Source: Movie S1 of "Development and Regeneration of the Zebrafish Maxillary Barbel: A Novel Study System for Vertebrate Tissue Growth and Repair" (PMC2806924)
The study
The authors describe the anatomy and development of the maxillary barbel, a whisker-like sense organ at the corner of the upper jaw, and its response to amputation.

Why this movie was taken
It is part of the description of the normal, uncut adult barbel. Fixed tissue showed vessels both ventral and dorsal to a central rod of connective tissue, and the authors wanted to observe them in life. The fish is a deeply anaesthetised adult Tg(fli1a:EGFP) zebrafish, whose endothelial cells carry EGFP, but this clip is in transmitted light (differential interference contrast), so no fluorescence is displayed. The barbel was laid over a glass slide under a drop of anaesthetic water. Single view of the shaft, base (proximal end) to the left. According to the paper, large dark melanophores typically form a row under the dorsal epidermis, and small rounded xanthophores are scattered in the epithelium. Clips were recorded for 10-30 s; the frame interval and scale are not given.

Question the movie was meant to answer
Is there movement of blood cells inside the living barbel shaft, and if so, where and in which direction?

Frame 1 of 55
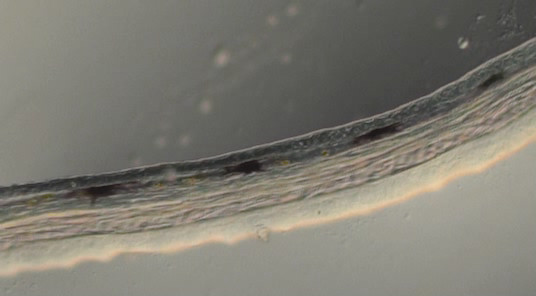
The maxillary barbel is a slender sensory whisker, with an epidermis carrying taste buds wrapped around a dermis of nerve, vessels and a connective-tissue rod that stiffens the shaft. Its living cells need oxygen and nutrients, which a long, thin appendage would get mainly from vessels running its length, with blood entering from the base and having to return there. Fixed tissue places vessels on both sides of the rod; this recording asks which of them carry moving blood cells, and which way. Fish red cells are nucleated, haemoglobin-filled ovals, large enough to follow by transmitted light without a label.

The uncut shaft looks intact, with continuous epidermis along both edges. Four large melanophores sit in a row under one epidermis, identifying that side as dorsal, and a few small rounded xanthophores lie near them; these anchored pigment cells can serve as landmarks against which to judge flow. Lengthwise strands through the core probably include the rod and vessel walls. Between the core and the pale ventral epidermis, short, obliquely stacked outlines with a faint haemoglobin-like tint could be red cells packed in a ventral vessel, though folded matrix could look similar. One still frame cannot show whether they are moving.

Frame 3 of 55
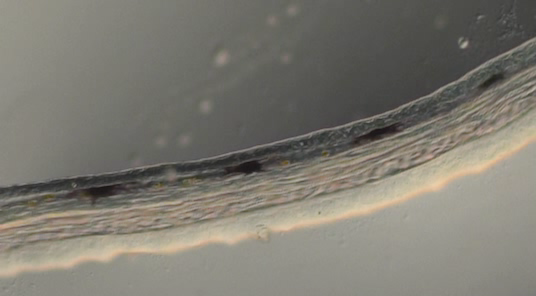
Blood is moving through the ventral side of the shaft. The melanophores and both epidermal edges have held their places, yet the short oblique outlines between the core and the ventral epidermis have rearranged, most clearly in the distal half, where they now stand out as a row of separate, slanted bodies. Folded matrix should stay fixed relative to the pigment cells, so this favours the earlier reading of red cells crowded in a ventral vessel. The heart is therefore still driving circulation under deep anaesthesia, renewing the oxygen supply along the shaft.

The cells are tightly packed and look alike, so the eye cannot match any one of them. The pattern as a whole in the middle and distal shaft, however, matches its predecessor best when it is moved toward the base by about a third of the distance between neighbouring melanophores. That is a first hint that this vessel returns blood to the head; two steps are too few to settle it. Around the melanophores, on the dorsal side, no stream of cells is evident, which does not exclude a vessel that carries no blood cells.

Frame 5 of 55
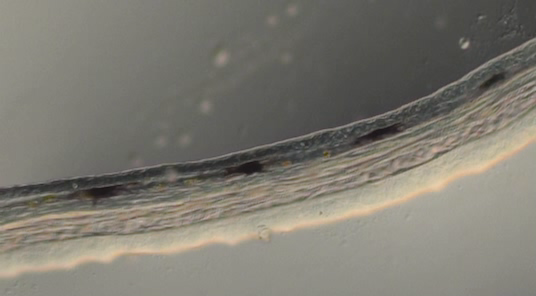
Blood cells are still streaming through the ventral vessel, and the movement now shows near the base as well as farther out. Under the most proximal melanophore, the mottled outlines between the core and the ventral epidermis take a new arrangement in each successive frame, while the melanophore, its short downward process, the xanthophores beside it and the vessel's ventral border keep their places and sharpness. A focus shift should alter these neighbours too, so it is not the explanation. Farther out, the slanted bodies have also been replaced by a different pattern, as expected if one continuous vessel carries red cells along the visible shaft.

The pattern renews so completely because the cells seem to travel several outline-widths between frames, which defeats matching by eye. Taken together, the steps so far still fit best with travel toward the base by about a third of the melanophore spacing each time, though these last two steps alone would not show it. The dorsal tissue around the melanophores still shows no convincing stream.

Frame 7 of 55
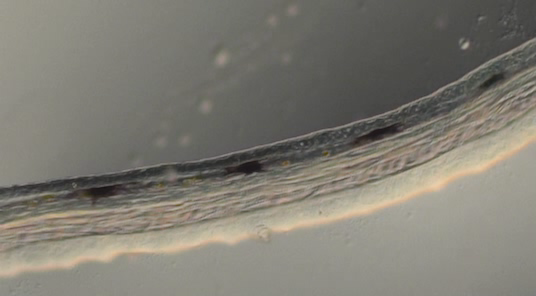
Red cells are still passing through the ventral vessel, and their packing appears to vary along it. In the distal half, a clear row of slanted bodies again lies just inside the ventral border, after less regular arrangements. Under the most proximal melanophore, the coarse mottling has given way to a finer, more lengthwise texture. The melanophores and the vessel border have not moved with either change.

Fish red cells are flattened ovals, so a crowded group seen partly edge-on could look like this slanted stack, while looser or differently turned cells would look smoother. That is a guess about the cause, but the tissue around them stays equally sharp, so refocusing does not explain it.

A similar row returning at about the same place need not be the same cells. The pattern in these two steps again fits travel toward the base by about a third of the melanophore spacing per frame, which strengthens the case for a return vessel. The tissue around the melanophores still shows no stream.

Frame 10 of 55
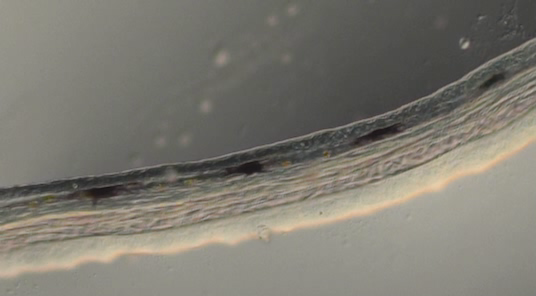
Red cells are still streaming through the ventral vessel, and their arrangement distal to the third melanophore has changed at every step. The regular slanted stack first opened into larger, loop-like outlines, which became longer and were then replaced by smaller, irregular ones. The ventral border of the vessel and the neighbouring melanophores stayed sharp and in place, so flow explains this better than refocusing. The looser groups are probably stretches where the flattened cells are tumbling or less tightly packed, which supports the earlier guess that packing and orientation vary along the stream.

The direction is now fairly clear. Over these three steps the pattern as a whole keeps advancing toward the base by about a third of the melanophore spacing per frame, as it did earlier, so this wide ventral vessel behaves as a return path. A loop-like outline that seems to shift only a little between frames is therefore probably a different cell each time. The tissue directly around the melanophores still shows no dorsal stream.

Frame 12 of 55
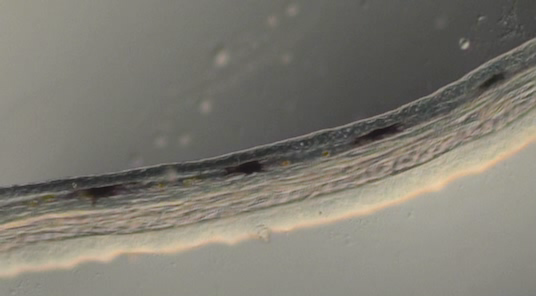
Red cells keep streaming through the ventral vessel without any visible stall. Near the base, beneath the most proximal melanophore, the mottled outlines change at each step and end as longer, smoother shapes along the ventral border. Beyond the third melanophore, the irregular group gives way to a slanted row again. The melanophore's short process, the neighbouring xanthophores and the lengthwise strands of the core stay put.

The changing outlines fill a band that looks more than one cell deep in places, suggesting a channel wider than a capillary, where red cells usually pass in single file. A companion recording of endothelial EGFP in this same shaft shows this band to be two parallel channels: a wide one along the ventral border, and a narrower one just dorsal to it, separated by a bright endothelial line.

In the wide channel the stream continues toward the base. In the narrower channel the faint haemoglobin-like patches seen so far fit travel the opposite way, toward the tip, by about three-quarters of the melanophore spacing per frame. That would make it the supply vessel, though this weaker signal still needs support. No stream is evident around the melanophores.

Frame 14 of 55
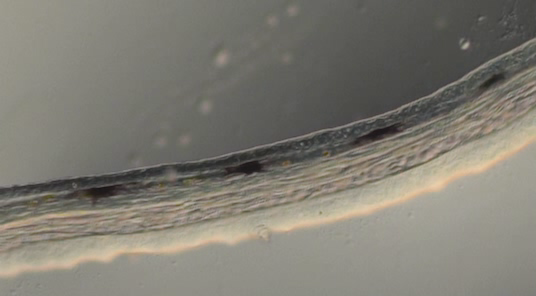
Red cells are still passing through the ventral vessel, with no change in the overall course of the flow. Under the most proximal melanophore, the longer, smoother outlines along the ventral border break up into small, mottled shapes and then into a finer texture. Beyond the third melanophore, the slanted outlines are again replaced by a different set. The pale lengthwise strand just dorsal to this band near the base keeps its place, so it is probably fixed connective tissue or vessel wall, with the main stream on its ventral side.

The pattern has not frozen between any of the successive frames here. Continuous flow does not by itself make the vessel a vein, since arterial pulses could fall between frames; the travel toward the base seen in the earlier steps is the better evidence. These two steps alone are too noisy to confirm either direction, and they give no sign that the flow has reversed. There is still no stream around the melanophores.

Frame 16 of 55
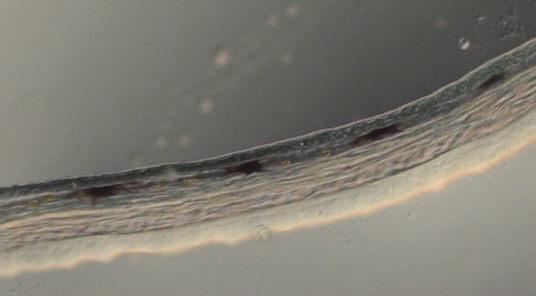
Red cells in the wide ventral vessel are travelling toward the base, and a marked group can now be followed. A small, strongly tinted patch lies between the second and third melanophores, reappears about a third of a melanophore spacing closer to the base one frame later, and reaches a point beneath the second melanophore in the next, fading somewhat. The surrounding pattern moves by the same amount, so blood here is returning to the head.

Just beyond the third melanophore, the plump slanted outlines give way to smaller, mottled ones, then to a fresh slanted row, while the dark ventral border beside them stays continuous and in place. The vessel shows no obvious change in width as its contents are replaced.

Toward the most distal melanophore, the changing texture reaches farther into the core, where fine oblique outlines fade and reappear beside lengthwise strands that hold their course. This is where the narrower second channel runs, so blood passing through it is the likely cause, although fixed fibres with slightly varying contrast could add to it. The tissue around the melanophores shows no stream.

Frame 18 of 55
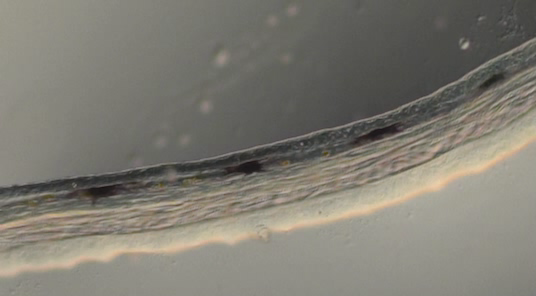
Red cells are still returning toward the base through the wide ventral vessel. The tinted patch that had reached the stretch beneath the second melanophore moves on by a similar distance to lie between the first and second melanophores, and the rest of the pattern keeps the same pace. Beneath the most proximal melanophore, the fine mottling becomes longer outlines, with a dark streak briefly lying along the ventral border, and then a smoother, lengthwise texture. The streak is probably the edges of cells passing close to the wall, because the border itself stays in place. Farther out, one slanted row is replaced by another.

Through this interval the cells look slanted distally but more lengthwise near the base. The flattened cells may be turned differently as the shaft curves, or the vessel may lie at a different depth there; neither can be tested in this single view.

The tissue around the melanophores again shows no dorsal stream.

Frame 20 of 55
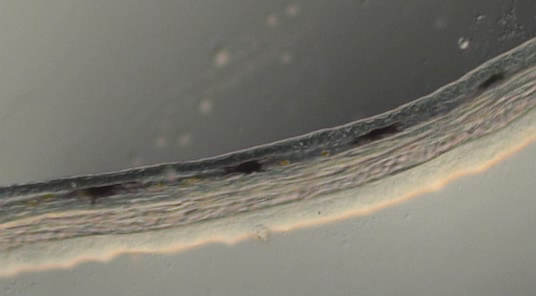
Red cells keep streaming toward the base through the wide ventral vessel, and no stall is visible; the pattern again advances about a third of the melanophore spacing at each step. Beneath the most proximal melanophore, the smooth, lengthwise texture breaks into short mottled shapes, then into coarser, wavy outlines edged by dark streaks. The melanophore's process, the neighbouring xanthophores and the pale strand dorsal to the vessel keep their places, so the vessel's contents are changing while the surrounding tissue stays still. Distal to the third melanophore, the slanted outlines are again replaced by a different set.

The quick return of mottling near the base weakens my suggestion that the shaft's curve or the vessel's depth makes cells there look lengthwise. Changing orientation or packing within the passing stream is probably enough to explain it, although the softer image midway may exaggerate the difference.

The pace has not visibly changed since the start, as expected of steady venous return, but pulsation between frames would be missed. No stream is evident around the melanophores.

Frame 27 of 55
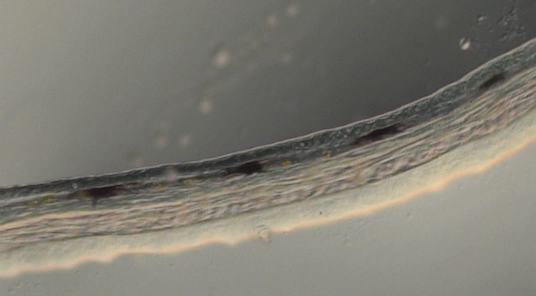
Red cells continue to stream toward the base through the ventral vessel, and over this longer interval the flow neither stops nor visibly slows. Beneath the most proximal melanophore, the coarse outlines break into short mottled shapes, then become mostly lengthwise and streaky, although their detail still differs from frame to frame. Meanwhile, between the second and third melanophores, where the texture along the ventral border had been smoother, the cells now form a distinct slanted row.

Streaks could mean that faster cells are blurring during the exposure, perhaps with the heartbeat. But the outlines farther out are crisp at the same moment, and one continuous vessel should not differ so much in speed over this short distance unless its width changed, which is not evident. Differences in packing or orientation remain the likelier cause.

The slanted row appearing nearer the base agrees with that direction of travel, and in the last step two tinted groups on either side of the second melanophore each appear one stride closer to the base. The tissue around the melanophores shows no dorsal stream.

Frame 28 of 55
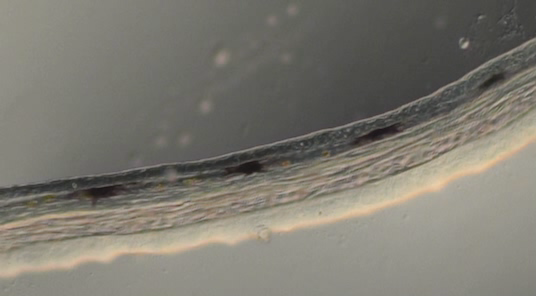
Red cells are still moving through the ventral vessel, and the slanted row between the second and third melanophores has broken up or moved on within one frame step. Smoother, less regular outlines now lie along that part of the ventral border, while larger slanted bodies stand out beneath and just beyond the third melanophore. The melanophores, their neighbouring xanthophores and the border hold their places, so the contents of the vessel have turned over. An ordered row that is lost this quickly was a passing arrangement of cells rather than folded matrix in the wall.

Near the base, the texture stays mostly lengthwise, with only its fine detail changed. Part of that streaking may be fixed strands overlying or bordering the stream, which would help explain its persistence.

The slanted bodies farther out are not the earlier row carried tipward: they differ in shape and spacing, and two tinted groups probably moved one more stride toward the base in this step, one passing the second melanophore. New cells arriving from the tip are the better explanation. No stream is evident around the melanophores.

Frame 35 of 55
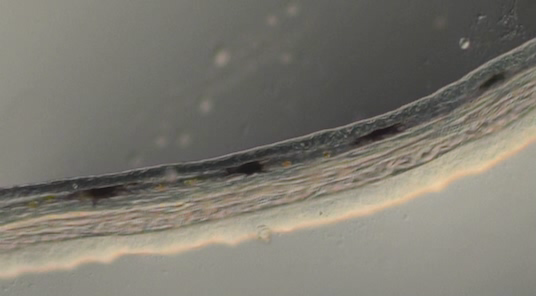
Red cells keep streaming toward the base through the ventral vessel, with no stall or clear slowing over this longer interval. Distal to the third melanophore, slanted bodies enlarge into loop-like outlines, tighten into a row, coarsen again, then give way to smaller, more irregular shapes. A faint warm tint travels with these outlines, as haemoglobin-filled cells would cause. The lengthwise strands just dorsal to the stream hold their course throughout, so they are fixed tissue, probably connective fibres or the walls of the two adjoining channels.

In the narrower channel dorsal to that stream, a tinted patch beneath the second melanophore is followed one frame later by one just short of the third. If they are the same cells, they moved tipward at the faster pace suggested before, as arterial supply would.

Near the base, the streaky texture has broken into short, mottled outlines again, so fixed strands cannot account for most of that streaking, as I suggested last time; it was mainly a passing arrangement of cells. No stream is evident around the melanophores.

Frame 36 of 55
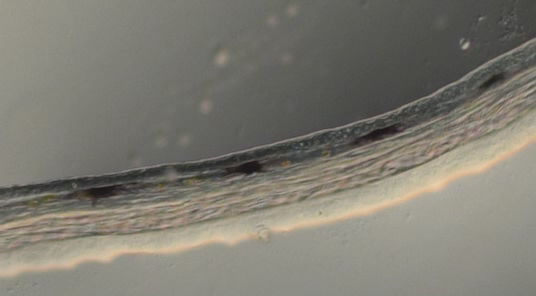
Red cells are still passing toward the base through the ventral vessel, and near the base the column now looks less evenly filled. Beneath the most proximal melanophore, the tinted texture was fairly continuous one frame ago. It has separated into warm, haemoglobin-like patches with a paler, greyer stretch between them, close to the ventral border. The melanophore's downward process and the pale strand dorsal to the vessel remain in place, so the change lies in the vessel's contents. The paler stretch is probably a small plasma gap or a group of thinly overlapping cells, which fits the earlier idea that packing varies along the stream. Chance overlap of cells or optical tint could look similar in a single frame.

Such a gap could mark the flow near the base, where the crowded cells are hardest to match, but it has no clear counterpart in the previous frame. Farther out, the pattern in this step again fits movement toward the base. No stream is evident around the melanophores.

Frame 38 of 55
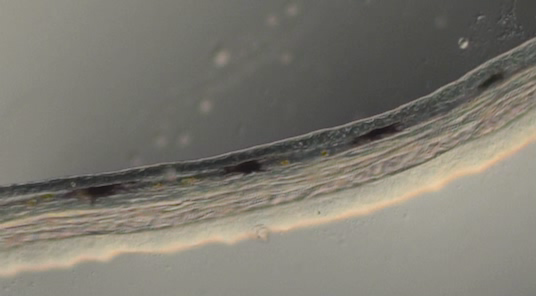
Red cells have refilled the stretch beneath the most proximal melanophore, so the paler interval was passing through the vessel rather than a fixed feature of its wall. Within one frame step, tinted, mottled outlines replaced it, and they then became more lengthwise, while the melanophore's process and the pale strand stayed in place. Beneath the third melanophore, mottled outlines have meanwhile given way to a clearer slanted row, so the column is still turning over farther out.

Blood is moving toward the base here too: a tinted group between the second and third melanophores moves about a third of a melanophore spacing baseward in the first step, and the tint along the whole vessel agrees. Smaller grey patches next lie closer to the base. The first, near the pale strand, is about as far along as the large gap should have gone, but at a different depth in the vessel; the second, near the ventral border, is too close to be the same gap one step later. They are probably separate thin stretches in a stream of uneven packing. No stream is evident around the melanophores.

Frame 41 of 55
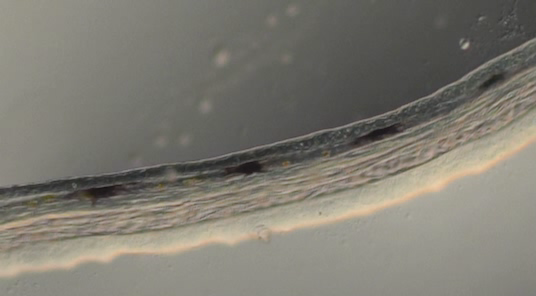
Red cells are streaming both ways along the shaft, in two adjoining channels. In the wide ventral vessel they still return toward the base, and the column beyond the third melanophore is replaced at each step without a stall: a tinted, slanted group gives way to larger, pale-centred outlines, and finally to a tighter slanted row. The pattern's advance is again about a third of the melanophore spacing per frame, so the pale-centred outlines in successive frames are probably different cells.

In the narrower channel just dorsal to it, a tinted patch can be followed outward: it lies beneath the second melanophore, then just short of the third, then well beyond it. Its stride is about three-quarters of a melanophore spacing, roughly twice that of the ventral stream. This supports the earlier hint that the narrow channel is the arterial supply and the wide one the venous return, running side by side.

The dark ventral border and the lengthwise strands hold their course between and around these moving columns. The tissue around the melanophores shows no dorsal stream.

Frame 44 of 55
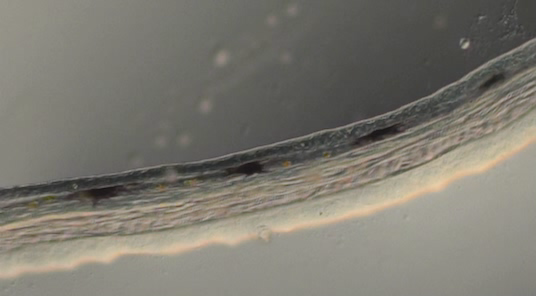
Red cells are still streaming through the ventral vessel, and the part of the column between the first two melanophores has been renewed at each step. Mostly lengthwise outlines break into shorter, mottled ones. Broader, warm-tinted patches and a dark oblique edge follow, and then finer slanted outlines lie against the ventral border. The dark edge is present in only one frame, so it was probably the rim of a passing cell or an overlap between cells, not a fixed fibre. A tinted group beneath the second melanophore moves toward the base over the first two steps, at the pace seen before. Beyond the third melanophore, the slanted row loosens, re-forms and becomes less regular.

In the latest frame, a faint, blurred warm patch lies in the core between the second and third melanophores, in the narrower, tipward channel. It is probably red cells in that supply vessel: a similar patch lay between the first and second melanophores one frame earlier, about one tipward stride away. The xanthophores keep their usual tint, so a general tint change does not explain it.

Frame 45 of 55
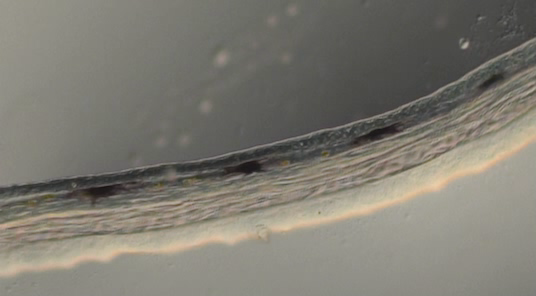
Red cells are still streaming through the ventral vessel, and both ends of the visible column have turned over in this single step. Near the base, the fine slanted outlines along the ventral border have given way to longer, streakier ones, with a small greyish stretch close to the border that may be another plasma gap. Beyond the third melanophore, the slanted outlines have become less distinct.

The melanophores and xanthophores have shifted together very slightly toward the base, but such small jitter has come and gone since the recording began. It is many times smaller than the cells' stride, so it neither reshuffles the vessel's contents nor mimics the flow.

The warm patch in the core is no longer evident, while the xanthophores keep their tint. That fits red cells carried onward through the narrower channel better than fixed pigment, although they cannot be recognised farther along. This one step is too noisy to measure direction by itself, and nothing suggests that either stream has changed.

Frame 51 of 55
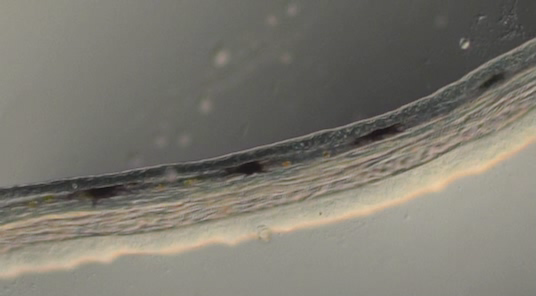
Red cells are still streaming through the ventral vessel toward the base, and no two successive frames show the same arrangement, so the flow has not stalled. Between the first two melanophores, streaky outlines break into tinted, mottled patches, become coarser slanted shapes, and end finer and more lengthwise. Beneath and beyond the third melanophore, indistinct outlines have given way to a regular slanted row.

In the narrower channel dorsal to this stream, a tinted patch beneath the second melanophore is followed one frame later by one just short of the third, about one tipward stride on. This adds to the evidence that the narrow channel carries the supply.

In the latest frame, a diffuse warm patch has appeared beneath the second melanophore. It lies within the wide ventral stream and is probably a group of closely packed or overlapping red cells, whose haemoglobin deepens the tint. The xanthophores keep their usual tint, so the patch is not a general colour change. It cannot be traced back through the preceding frames.

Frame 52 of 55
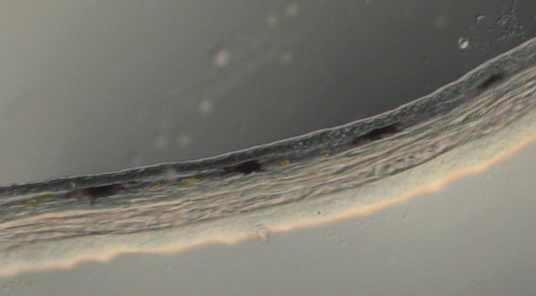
Red cells are still returning toward the base through the wide ventral vessel, and the diffuse warm patch now shows it: from beneath the second melanophore it has moved about a third of a melanophore spacing toward the base, and become smaller and fainter. Its travel at the pace of the whole column identifies it as a passing group of red cells rather than pigment or a tint fluctuation.

The regular slanted row beneath and beyond the third melanophore has broken up in the same step. Smoother, less evenly spaced outlines replace it, with only a short slanted group left near that melanophore, so the row was again a passing arrangement of cells. Near the base, the tinted outlines beneath the first melanophore have also been redrawn, while the dark ventral border and the pale strand dorsal to the vessel persist.

In the narrower channel the tint again fits movement toward the tip in this step. The pigment cells' slight jitter is far too small to account for either movement, and no stream is evident around them.

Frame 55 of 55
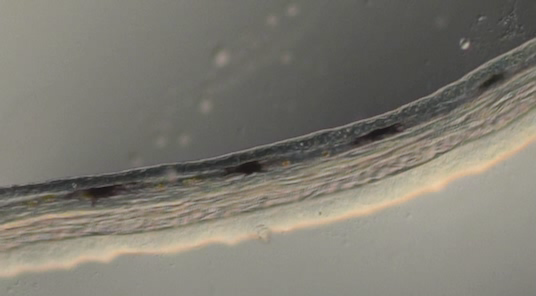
Red cells are still streaming through the ventral vessel as the recording ends, so circulation continues along the visible shaft under deep anaesthesia. The warm group followed before goes on toward the base, probably passing beneath the first melanophore. There the long outlines and dark streaks break into short, mottled shapes, then into a finer, paler texture that changes again in the last step. Beyond the third melanophore, slanted outlines are also redrawn at each step. The melanophore's process, the xanthophores and the vessel's ventral border persist, so the turnover lies in the vessel's contents.

Across the recording, blood runs in two opposed streams on the ventral side. The wide channel along the ventral border carries red cells toward the base at a steady pace, so it serves as the vein; the narrower channel just dorsal to it carries them toward the tip about twice as fast, and so is probably the artery. The vessel under the dorsal epidermis, which the companion endothelial recording shows at the level of the melanophores, shows no moving cells. That fits a lymphatic, but absence of blood cells alone cannot prove it.

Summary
The maxillary barbel is a long, thin sense organ whose living tissues depend on blood entering and returning through its base. Here red cells streamed both ways along the shaft, in two adjoining channels on the ventral side. Frame 1 showed only crowded, faintly tinted outlines; by frames 3-5 these had rearranged while the melanophores, xanthophores and vessel border kept their places. In the wide channel along the ventral border, the pattern advanced toward the base by about a third of the spacing between neighbouring melanophores per frame, several outline-widths, at a steady average pace and without a visible stall. Tinted groups of cells could be followed doing this (frames 14-17 and 51-52). In the narrower channel just dorsal to it, the fainter tint moved toward the tip about twice as fast (most clearly frames 39-41). Cell arrangement varied: slanted rows alternated with looser, loop-like groups, and a paler stretch, probably a plasma gap, appeared near the base at frame 36. The vessel border did not move. Slight jitter of the whole tissue, present throughout, was far too small to explain the flow. The frame interval and scale are unknown, so true speed and heartbeat pulsation cannot be judged.

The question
The movie answers the question. Blood cells move inside the living shaft, ventrally, in two opposed streams. The wide ventral stream runs toward the base, so its vessel serves as the vein; this is well supported in the middle and distal shaft across the whole recording, and less strongly near the base. The narrower stream beside it runs toward the tip and is probably the artery; its signal is weaker and shows best in the middle of the shaft. A companion recording of fli1a:EGFP in the same shaft shows these two parallel channels, with an endothelial line between them. It also shows a dorsal vessel at the level of the melanophores, where no moving cells were found here. Its authors call that vessel a putative lymphatic; lack of blood cells fits this but does not prove it.

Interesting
1. Supply and return run side by side. In zebrafish tail-fin rays an artery is likewise flanked by veins (PMC12924073). The tipward stream is about twice as fast in a channel about three-quarters as wide, which is roughly what equal outflow and return would need if both are round tubes with similar cell content. Confidence is low to moderate, because depth was not measured. High-speed imaging of labelled red cells (such as a gata1 reporter) with confocal stacks of the endothelium would test it.

2. The returning red cells repeatedly form regular slanted rows that loosen and re-form (frames 12, 27-28, 41, 51-52). Flattened cells may align when crowded, so packing could affect flow resistance. Confidence is moderate for the rows, low for the cause. Relating cell orientation to local speed and haematocrit would test it.

3. The dorsal vessel is lined by fli1a:EGFP cells yet carries no visible blood cells. It could be lymphatic, or a blood vessel that was closed or filled with plasma alone. Lymphatic markers such as lyve1b or prox1a, and uptake of dextran injected into the tissue, would distinguish these.

